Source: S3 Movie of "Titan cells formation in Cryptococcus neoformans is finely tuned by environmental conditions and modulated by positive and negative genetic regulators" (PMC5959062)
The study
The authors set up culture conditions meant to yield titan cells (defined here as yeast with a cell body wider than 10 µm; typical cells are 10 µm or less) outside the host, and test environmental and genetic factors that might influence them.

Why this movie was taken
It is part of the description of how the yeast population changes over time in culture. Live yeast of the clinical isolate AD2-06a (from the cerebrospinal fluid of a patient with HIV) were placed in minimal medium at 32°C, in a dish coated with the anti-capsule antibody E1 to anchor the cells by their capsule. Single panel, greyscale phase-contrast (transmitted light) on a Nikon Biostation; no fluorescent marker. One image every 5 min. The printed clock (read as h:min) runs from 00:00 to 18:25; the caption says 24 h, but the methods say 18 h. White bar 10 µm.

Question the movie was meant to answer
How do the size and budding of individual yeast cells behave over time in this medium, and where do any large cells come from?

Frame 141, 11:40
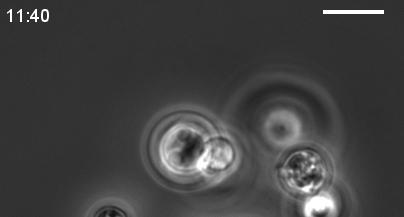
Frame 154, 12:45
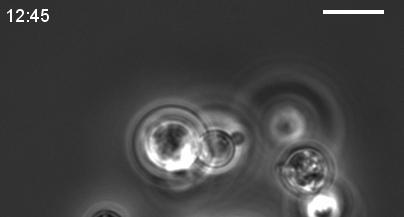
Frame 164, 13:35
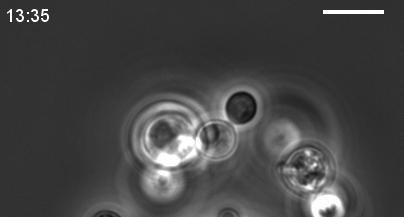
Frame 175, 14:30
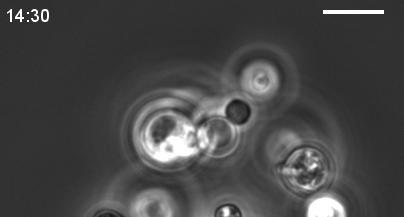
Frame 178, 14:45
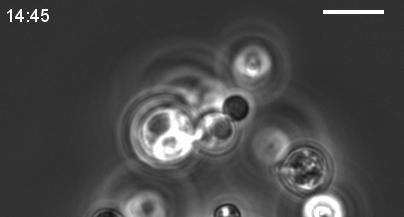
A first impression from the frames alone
The same rapid granular collapse hits a swollen cell and two small cells. Seen: the mother (09:25-09:40), the edge cell (14:25-14:30) and the small progeny (16:55-17:00) each turn within minutes from a smoother interior to sharply bounded dark and bright pockets, appear to shrink, and then hardly change. The mother keeps nearly the same granules for almost nine hours. Inference: one stereotyped event, perhaps vacuole rupture, loss of turgor or regulated death, independent of size and age. All three are well-focused cells near the dish, while the defocused founder survives, so contact with the antibody-coated surface could matter; equally, collapse may only be recognisable in focused cells. Death was not tested.

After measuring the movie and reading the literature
Four yeast cells abruptly shrink and freeze
In one field of a movie meant to show yeast swelling into giant cells, 4 of 7 cells that could be followed abruptly turned granular, drew in, and showed no visible recovery; they may have died, but no test of death was made.

Whether these cells died, and why, is untested: the movie has no viability dye, vacuole marker, regrowth test or unexposed field. What is seen is that 4 of 7 cells that could be followed abruptly turned granular and drew in. Cells lost from focus were not counted.

The original mother, about 8.5 um wide with an attached bud, becomes patchy at 09:30. By 09:35 about five smaller round compartments replace its smooth interior, and its visible body draws in to about 7 um by hand reading. A second change follows at 10:05. Its contents then become nearly still: similarity over ten frames rises from 0.2-0.5 to 0.90-0.95, although the pattern drifts slowly to the end. The bud slows at about the same time but later appears wider and moves away, so it may be alive. A right-edge cell that was enlarging drops from 4.9 to 4.3 um at 14:30, and a progeny cell from 4.75 to 4.3 um at about 17:00. A fourth cell, at the lower left, breaks up inside at 09:25; its shrinkage is by eye only.

Focus or lighting steps are unlikely. Other-cell regions are steady at the mother and progeny events and less clean at the right-edge event, where cells move. The progeny's correlation drop is no deeper than earlier drops caused by movement, so that event rests on crops and diameter.

Death with loss of turgor is the most likely reading, at about 70%. Vacuole rupture as the first step suits the left edge cell but not the mother, whose compartments outlast the shrinkage; the other two do not resolve it. Vacuole fragmentation under stress is known in this organism.

The antibody surface is not needed if S1 was uncoated, as its Methods passage suggests. There, 1 of 5 large cells viewed through time became granular and drew in over about 20 min, more slowly than in S3. Eight further S1 cells were only measured by a correlation that does not detect this event reliably, so they count neither way. S2 could not be tested. Focus bias also favours finding collapsed cells near the dish.

The passages searched do not report the collapse, and Fig 3D crops this movie to the swelling neighbour. Other figures were not opened. Loss of single yeast during long imaging is ordinary, and light, medium and chance cannot be separated. The value is a caution, from four cells in one field and one in another movie, that cell loss should be scored in such time courses.

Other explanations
(a) Vacuole rupture as first step: about 25%. The left edge cell loses its single large vacuole between frames 113 and 114; in the mother round compartments outlast the shrinkage. Not resolved in the other two; no vacuole marker.
(b) Contact with the E1-coated surface: about 15%. The recognised collapses are in focused cells, but S1 cell A shows a similar, slower event where the Methods passage mentions no coating; that S1 was uncoated is inferred. Focus bias: dividing cells move out of focus.
(c) Light, nutrient or pH stress in the imaged dish: cannot be excluded, about 40% as contributor; no unexposed field.
(d) Shared trigger: about 15%. Left edge and mother collapse within 5-10 min, but the others follow about 5 and 7.5 h later.
(e) Focus or field jump: under 5%; other-cell controls are good at 115-116 and 205, less clean at 175.
(f) Reversible volume change: about 20%. No recovery seen in about 9 h (mother; left edge clipped), 4 h (right edge, clipped) and 1.4 h (progeny, short).

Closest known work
Nearest opened: PMC8305764 (passages), vacuole fragmentation in C. neoformans under oxidative stress, metals, heat and fluconazole, with hyperosmotic shock cited as a trigger in S. cerevisiae. Same: fragmented vacuole, as seen here in the mother. Different: no abrupt shrinkage of single untreated cells in the passages read. 
Also opened in passages: PMC5959062 (source, same movie, collapse not described); PMC3493551, S. cerevisiae mothers imaged until death, aged cells of another species; PMC6620289, C. neoformans lifespan and drug killing in a microfluidic device, this morphology not found; PMC10312749, loss of viability by CFU at alkaline pH in RPMI; PMC9426920, C. gattii titan cells, no collapse found. 
Left as new: only the timed description in four S3 cells and one S1 cell. Absence of a report rests on a limited search.

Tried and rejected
Mother ROI first too low (part of 22), redone in a check. Left-edge and last progeny circle fits rejected. S1 cell A: fitted radius 29 to 22 px may be a jump to an inner ring; its correlation at 207 (0.919) and 216-217 (0.96) is not its lowest (0.878 at frame 45), and dips in other S1 cells are deeper, so in S1 correlation does not detect collapse. My earlier statement that 12 other S1 cells did not collapse is withdrawn: only 4 of those 12 were viewed, at sampled frames; c, d, f, j, k, l were not viewed in time-series crops; h and i have unexplained low correlations. Cell B, not seen budding at sampled frames, did not collapse. Small dark S1 cells with bright spots were not traced to an onset. Late entrants at the right border gave nothing usable. Checks failed on import; a check partly failed for memory, repeated in 24. S2 overview only.

